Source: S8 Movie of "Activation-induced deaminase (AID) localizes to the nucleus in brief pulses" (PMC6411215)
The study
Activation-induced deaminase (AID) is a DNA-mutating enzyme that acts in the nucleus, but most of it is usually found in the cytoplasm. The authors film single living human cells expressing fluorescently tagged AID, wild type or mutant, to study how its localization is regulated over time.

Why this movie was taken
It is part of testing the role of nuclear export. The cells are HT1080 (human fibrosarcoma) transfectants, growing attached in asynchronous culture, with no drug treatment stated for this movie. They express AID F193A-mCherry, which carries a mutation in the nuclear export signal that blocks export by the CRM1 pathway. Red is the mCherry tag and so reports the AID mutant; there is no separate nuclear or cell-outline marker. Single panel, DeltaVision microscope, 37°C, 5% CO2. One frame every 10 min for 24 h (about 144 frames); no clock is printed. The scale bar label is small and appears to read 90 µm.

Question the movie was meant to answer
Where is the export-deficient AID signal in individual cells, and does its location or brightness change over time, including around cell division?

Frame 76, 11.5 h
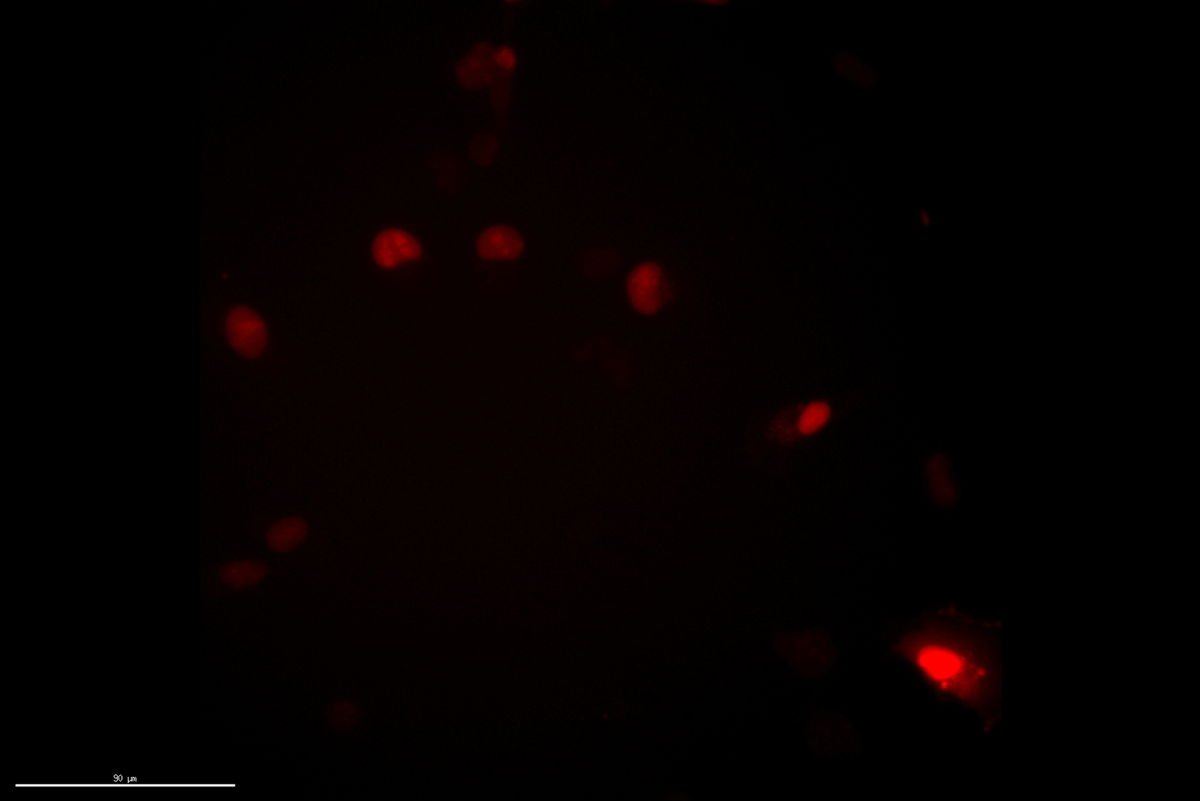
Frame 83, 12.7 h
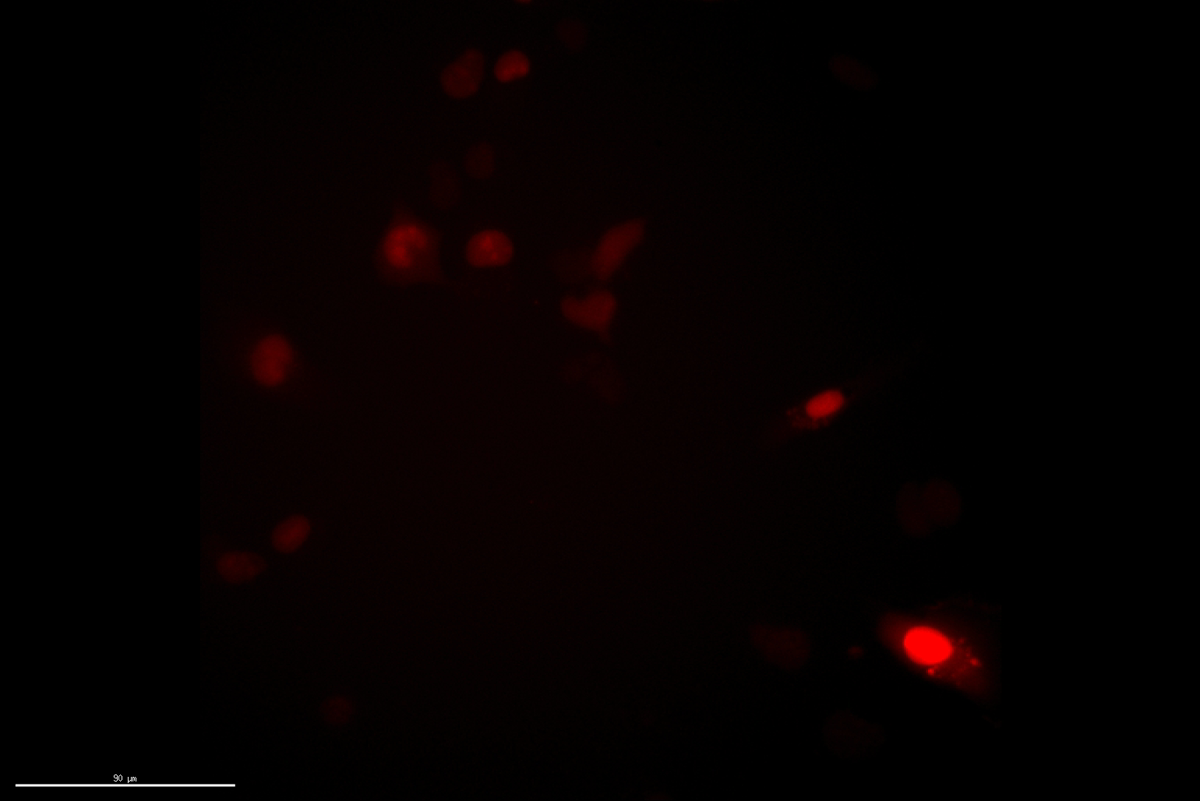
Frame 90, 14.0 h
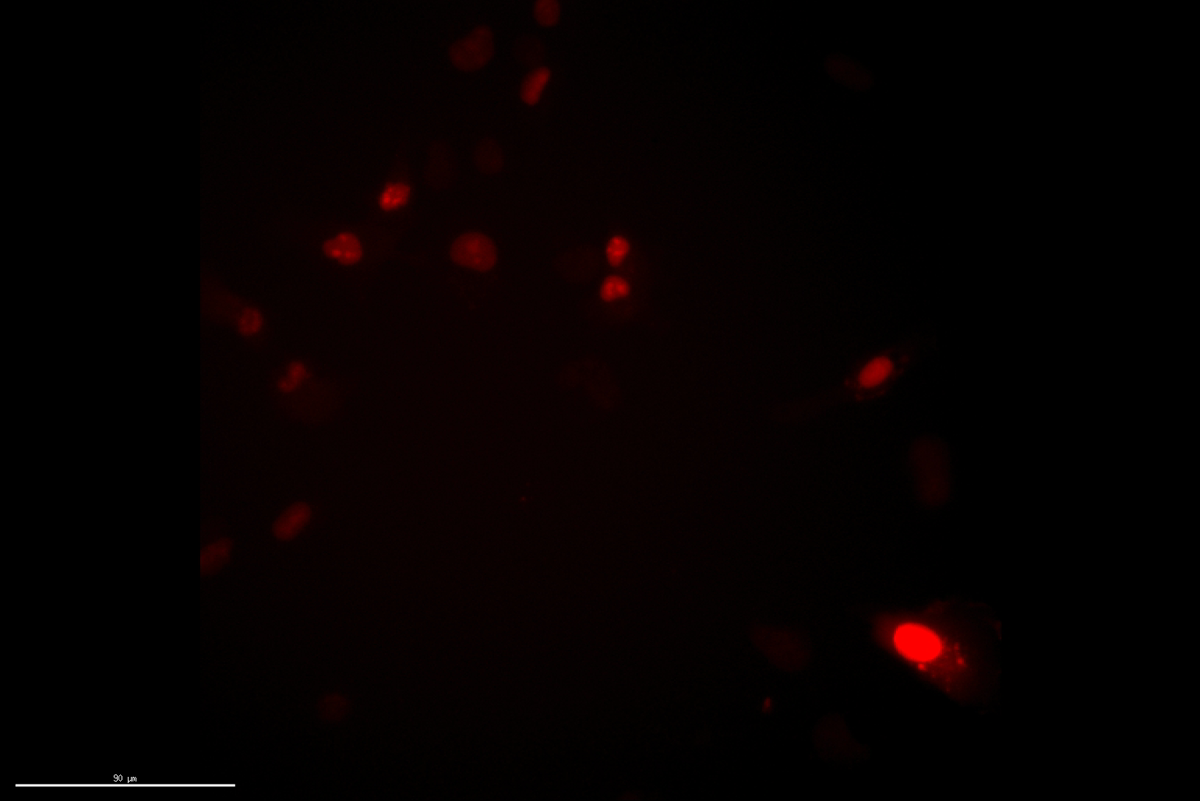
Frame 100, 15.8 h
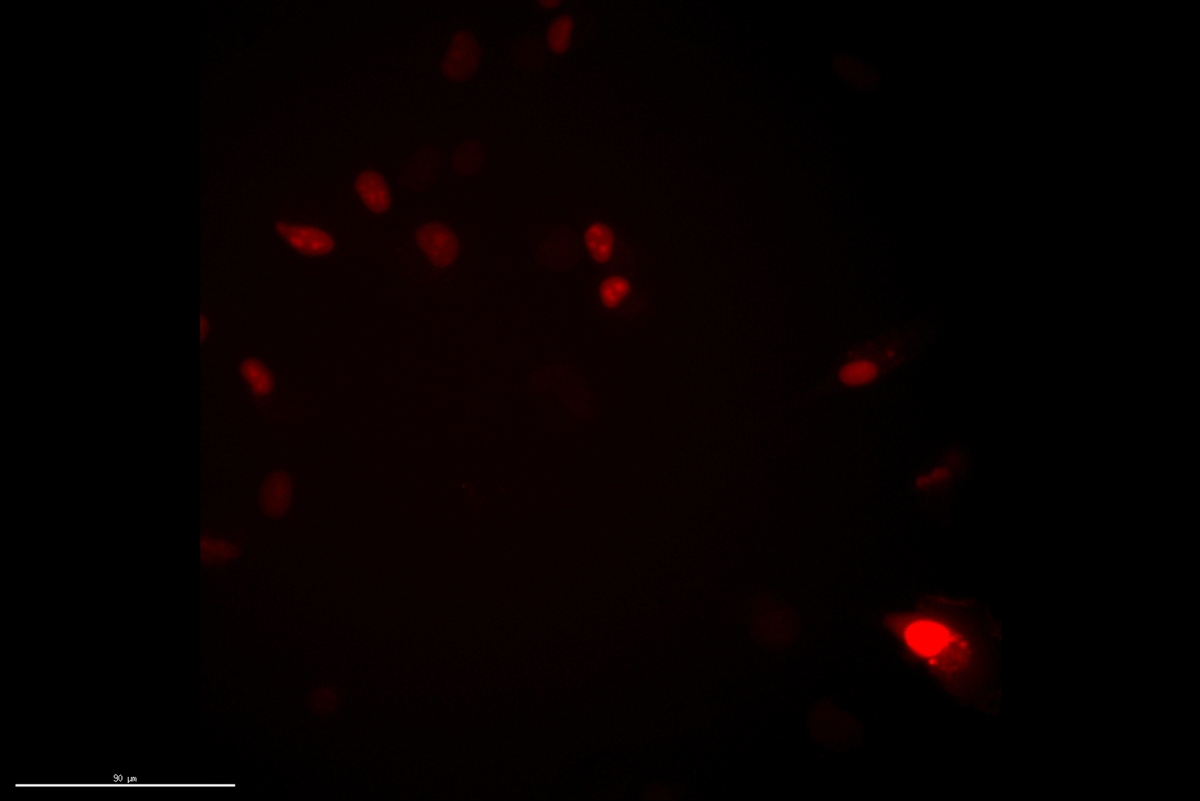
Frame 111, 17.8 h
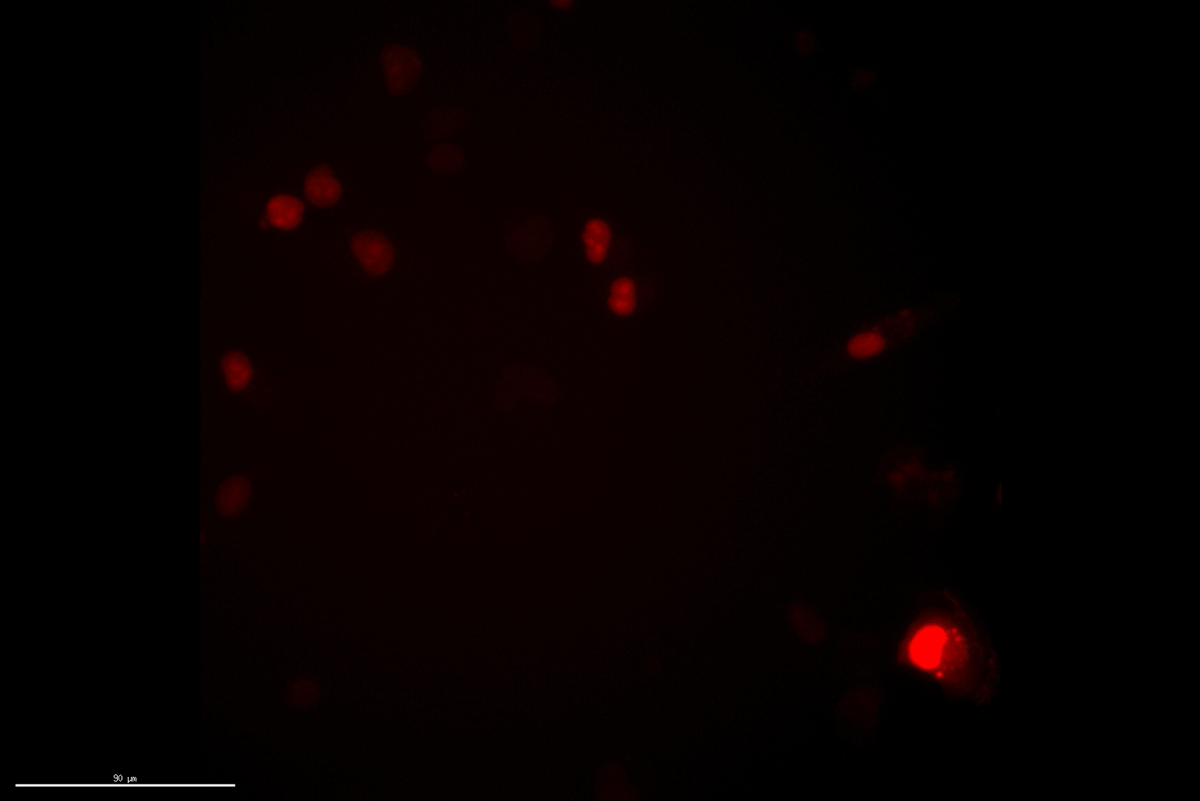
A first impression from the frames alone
Two halves of one division rebuild import-competent nuclei about two hours apart. Seen: after the uneven split near 14.2 h, AID F193A gathers into a crescent, then a dumbbell band, in one part from 14.4 h. The adjoining round part stays diffusely filled until about 16.5 h, when AID gathers in several small lobes. Known: sister chromatin masses normally rebuild envelopes nearly together because CDK1 falls throughout the cell, and other cells here recapture AID in about 10-40 min. Inference: after furrowing the two parts may have exited mitosis independently, or one had scattered chromosomes whose small envelopes sealed or imported poorly. With export blocked, AID would report the first import-competent envelope in each part.

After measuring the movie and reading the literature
Late nucleus may just be out of focus
In one abnormal cell division, one half showed a concentrated nucleus about 110 minutes before the other, but the late half was blurred or overlapped for nearly all of that time, so the delay cannot be trusted and may be largely a focus effect.

What cannot be tested comes first. The claim needs to know whether the round half contained chromatin and sealed nuclei before frame 103. The movie has no chromatin or envelope marker and no z-sections. The only available pixel test, blurred lobes against an empty sphere, does not discriminate, and it barely works even on in-focus frames where lobes are visible.

The cell is real and its division is abnormal. It stays round and evenly filled for about 100 minutes and parts irregularly at frame 91, where ordinary divisions in this movie are round for three or four frames. One part gathers AID into a crescent at 92; the adjoining round part shows lobes only at 103. That is an apparent lag of 110 minutes in one of one abnormal division. In eight of nine ordinary divisions, picked by eye in three movies, sisters recapture AID within about one frame.

The lag rests on reading a hazy object. From 93 to 98 the parts overlap. At 99-102 the round part has an edge about twice as wide, relative to its radius, as the earlier mitotic cell, and the edge narrows in places from 103. Blurring frame 103 by 2.0-2.5 micrometres reproduces frame 102 at about unchanged brightness. Neighbours remain sharp, suggesting local height. The ninth ordinary division, in S9, also shows one sister as a haze that turns into a sharp nucleus at frame 21.

Several results go against this reading. A sphere without nuclei fits equally at 102 and slightly better at 99. Raw edge widths overlap those of the mitotic cell, and frame 103 is still soft on two sides. At 92 the ball is less blurred and has no crescent. Integrated signal matches at 102-104 but varies at 99-101. In S9, frame 18 fits with only half the later signal, so real late gathering may contribute there.

The early half is also less clean than described: it dims and refills at 94 and 96-97 while total signal holds, through height change, leakage, or the attenuation the paper reports for this mutant.

I judge late appearance through defocus after an aberrant mitosis most likely (about 0.5). Poorly importing small nuclei are credible, given that lagging chromatin lacks pores and importin beta (PMC5814256). Independent mitotic exit is possible but weakly supported. Fig 4, S1 Fig and the passages read do not report this cell; S1 Table and S3 Fig were not opened. No matching report was found in limited searches. Cause and mechanism are untested.

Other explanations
1. Scattered chromosomes formed small envelopes that sealed or imported poorly; a real delay of uncertain length. For: long mitosis, lobed nuclei in both parts, diffuse filling of the left daughter at 108 and 112. Against: lobes do not time envelope closure; no marker. About 0.2.
2. Independent mitotic exit, one half staying mitotic about 110 min. For: crescent at 92 with no crescent in the ball, lobes at 103. Against: the reporter cannot show CDK1 state; the part is blurred or overlapped for most of the interval; seen in 1 division, and in 0 of 9 ordinary ones. About 0.1.
3. The halves repeatedly lose and regain AID (attenuation as the paper reports, or leakage), masking early capture. For: dips at 94 and 96-97 with steady total. Against: height change can dim a crescent. About 0.1.
4. Two different cells. Disfavoured: one body at 89-90 splits at 91, and total is continuous from 89 to 102 (38k to 40k), though 93-98 overlap.
The remaining 0.1 is unassigned.

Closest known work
Nearest opened: PMC5814256 (passages): lagging chromatin assembles lamin A/C but fails to recruit nuclear pore proteins and importin beta, under PLK1 control. Same: import-poor envelopes on mis-segregated chromatin. Differs: fixed, marked HeLa/U2OS cells and chromatin within one division; no two-hour lag between halves.
PMC6706241 (opened by passages): cyclin B1 degradation and midzone Aurora B/Cdk1 set the time of nuclear envelope reformation. Same: timing of mitotic exit. Differs: no uncoupled daughters in the passages read.
PMC8605325, PMC8080619 (abstracts only): micronuclear membrane instability and rupture.
Searches for asynchronous sister rebuilding gave no direct match in titles or abstracts. Left as new: only an unproven 110-minute lag in one cell.

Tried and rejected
Stage focus drift: neighbours stay sharp at 91-104. Bleaching or signal loss: total does not fall; totals after about 111 include an entering neighbour and are not used. Splices or duplicates: no zero or jump in frame differences. Saturation: cell peaks are below 70 of 255. Blurred-lobe fit: fails to discriminate and fails its in-focus positive control, so not proof of nuclei. Edge fits on overlapped frames 93-98: unstable, not used. Right-half sums at 105-106: centres misplaced, discarded. First crop cut off the cell and was redone. First import script failed. The automatic mitosis finder in S9 mainly picked large nuclei, so divisions were chosen by eye.

